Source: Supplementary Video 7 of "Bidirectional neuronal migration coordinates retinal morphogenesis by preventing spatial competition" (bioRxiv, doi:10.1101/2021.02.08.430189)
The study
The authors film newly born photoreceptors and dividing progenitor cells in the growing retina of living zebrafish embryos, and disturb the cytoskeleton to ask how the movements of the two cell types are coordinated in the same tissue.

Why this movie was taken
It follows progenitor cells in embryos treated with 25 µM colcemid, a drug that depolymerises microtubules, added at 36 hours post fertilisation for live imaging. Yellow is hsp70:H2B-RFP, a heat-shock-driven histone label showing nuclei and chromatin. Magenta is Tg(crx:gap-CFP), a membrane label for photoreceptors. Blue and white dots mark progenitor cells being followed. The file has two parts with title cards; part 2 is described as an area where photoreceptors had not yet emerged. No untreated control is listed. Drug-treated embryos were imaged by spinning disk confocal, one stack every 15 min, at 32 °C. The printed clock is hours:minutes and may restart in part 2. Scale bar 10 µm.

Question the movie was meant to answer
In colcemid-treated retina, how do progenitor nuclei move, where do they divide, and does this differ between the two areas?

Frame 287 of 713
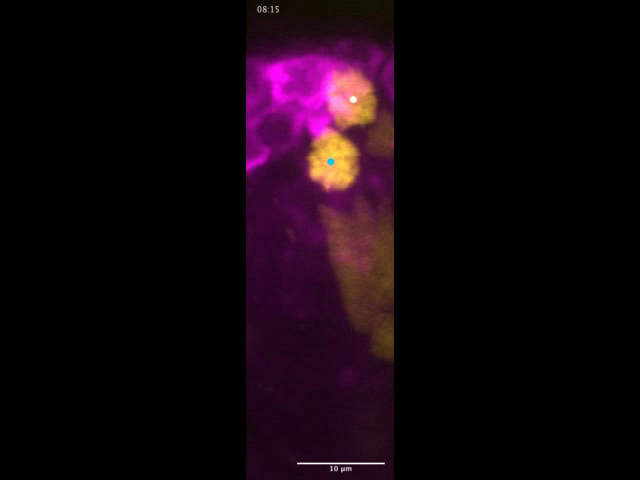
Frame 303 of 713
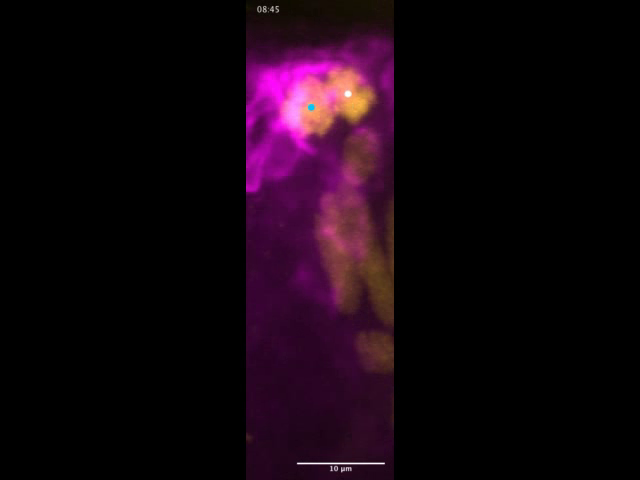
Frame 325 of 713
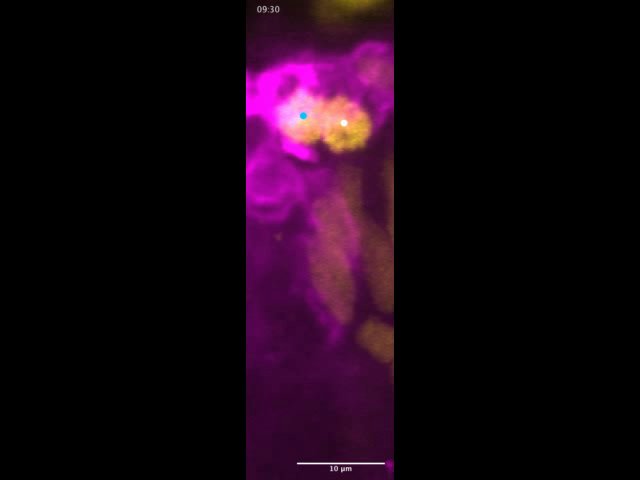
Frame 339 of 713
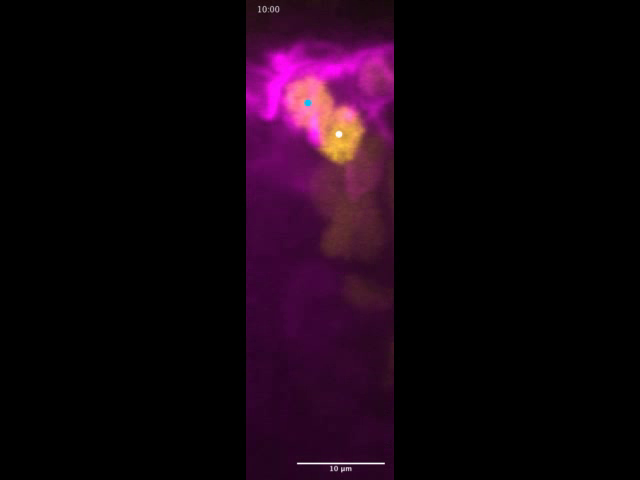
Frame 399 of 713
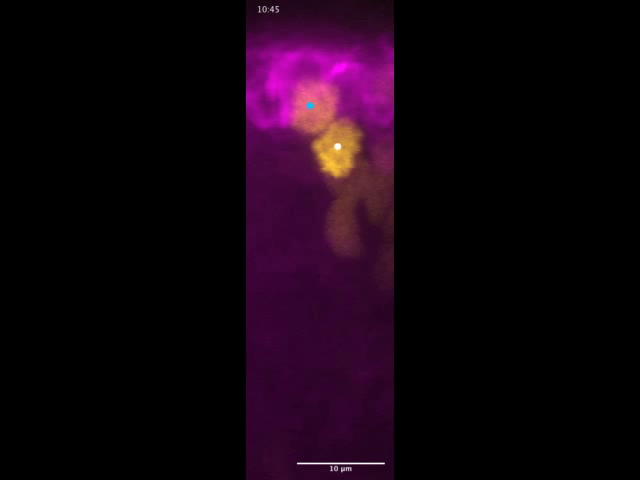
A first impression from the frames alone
Mitotic progenitors reach the apical region, then lose their place among photoreceptors. Seen: both nuclei condense by 08:15, lie close to the apical boundary and side by side by 08:45-09:00, then sink and stay undivided, ending with tops about 3-4 and 8 µm below it at 10:45. In part 2 a rounded progenitor holds the surface for about two hours. Inference: the subapical mitosis here is mostly failure to stay at the surface during a long mitosis, not failure to reach it. Crowding by trapped photoreceptors is the leading cause, but a small sample and differences in tissue age or drug exposure remain.

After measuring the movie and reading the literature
One stalled dividing cell sinks below photoreceptors
In a zebrafish retina treated with a drug that dissolves microtubules, two dividing cells entered the outer layer of young photoreceptors and stalled, and one of the two then slid about 6 µm back until it lay mostly below that layer; why it slid is untested.

No test of cause was possible with this movie, and the counts are tiny: 2 of 2 arrested progenitors entered the photoreceptor layer, 1 of 2 clearly sank afterwards, and 0 of 1 sank in the area without photoreceptors. What follows is a description of those cells, not of progenitors in general.

Retinal progenitors carry their nuclei to the apical surface to divide. The source paper holds photoreceptors at that surface with colcemid and argues that progenitors meet a barrier and enter mitosis below it. The first reader saw cells arrive, then lose their place.

Arrival is seen, at the resolution of the marker. The white cell's chromatin came within 1.5 µm of the upper edge of the photoreceptor membrane signal at 08:15. The blue cell condensed 8.2 µm down, which supports the paper's subapical entry, but then climbed while condensed to 1.8 µm by 09:00. The paper's arrowhead marks this cell at 08:15; in its own 09:00 panel the cell is among the photoreceptors.

Loss is clear in one cell. From 09:00 to 10:45 the white cell sank from 1.5 to 8.0 µm, with two pauses, ending mostly below the layer with its top still at the lower margin. The blue cell lost about 2 µm, with a partial return at 10:00, and stayed inside. At the start of sinking, membranes moved 0.7 µm and nuclei 2.3 µm. A probable change of imaging depth at 09:45-10:00 weakens later values. Neither cell divided in 2.5 hours; the closing frames are frozen.

In part 2 one arrested cell held its place for about 2.5 hours, measured against a different reference. The other divided at 01:15. With 20 µM colcemid, cells divide soon after addition and arrest from about 120 minutes (PMC2791877), so I infer that cell is no control for full microtubule loss.

Displacement by neighbours is my leading guess, at 45%. A dim nucleus seems to take the higher position, but its tracking failed, and the blue cell in the same crowd did not clearly sink. Weakened attachment without microtubules, 30%, is a serious rival: nocodazole lowers junctional cadherin in chick, and stil-mutant retinas hold stalled mitoses throughout. Without a junction marker, surface contact and detachment are unproven.

Crowding-driven progenitor loss is known, and Fig. 5G prints this sequence without describing or measuring the sinking. 'Mostly failure to stay' is not supported by 1 of 2. What remains is narrow: for one cell, a subapical position late in arrest was not failed arrival. Fixed images cannot show how often this happens; depth tracks from many cells would.

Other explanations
1. Weakened apical anchoring from microtubule loss and arrest, about 30%. For: nocodazole lowers N-cadherin at apical junctions in chick neural tube (PMC5653239); stil-mutant zebrafish retinas at about 30-32 hpf have mitotic cells throughout (PMC3814721), so misplaced stalled cells need no photoreceptor barrier. Against: nocodazole reduced neuronal delamination in that chick study; colcemid-treated earlier retina arrests apically (PMC2791877); the part 2 cell holds. Untested here.
2. The paper's barrier at arrival, as the whole story, about 10%. For: blue condensed at 8.2 µm; fixed tissue has deep mitoses. Against: blue then rose to 1.8 µm within 45 min and white was at 1.5 µm when clearly condensed. As a cause of subapical mitotic ENTRY the paper's account remains possible for 1 of 2 cells.
3. Focus, projection or tilt change, about 10%. For: manual drift correction and maximum-projected substacks in Methods; image change at 09:45-10:00. Against: most of the sinking precedes it and the two neighbours diverge.
4. Dying or crx-positive cells, about 5%. Membrane ownership is unresolved; no fragmentation seen.

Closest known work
Nearest: PMC2791877 (opened): same tissue, similar drug dose (20 µM). Nuclei still migrate apically and arrest at the apical side; cells divide shortly after addition and arrest from about 120 min. What is left as new: one arrested cell sinking after arrival where a photoreceptor layer is present, and one condensed cell still rising 6.4 µm.
PMC3814721 (opened): stil mutants with prometaphase-stalled cells throughout the zebrafish retina; morphants mostly apical. Differs: centrosomal gene defect; passages read do not follow a cell reaching then leaving the surface.
PMC4309187 (opened): crowded TAG-1-knockdown cortical progenitors delaminate in mouse. Differs: tissue, not arrested mitoses.
PMC5653239 (opened): microtubule loss lowers apical N-cadherin in chick, yet fewer neurons delaminate.
PMC8356022 (opened): mouse rod nuclei drift basally, likely pushed by neighbours; mitotic nuclei accumulate apically in low demecolcine.
PMC7538155 (abstract only): tests apical crowding as driver of basalward nuclear motion in zebrafish retina.

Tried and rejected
Equal sinking of both cells: rejected, 1 of 2 only. Whole-tissue drift as the cause at 09:00-09:15: rejected, 0.7 against 2.3 µm. White cell wholly below the layer: corrected, its top is still about 0.7 µm above the lower half-maximum. Times after 10:45: frozen frames. Automatic tracking of the dim third nucleus: failed. Two part 2 segmentations failed and were replaced by line profiles, where magenta was absent at 04:30. The cut-off 07:30 blue segmentation is not used. No published version found in the PMC search.

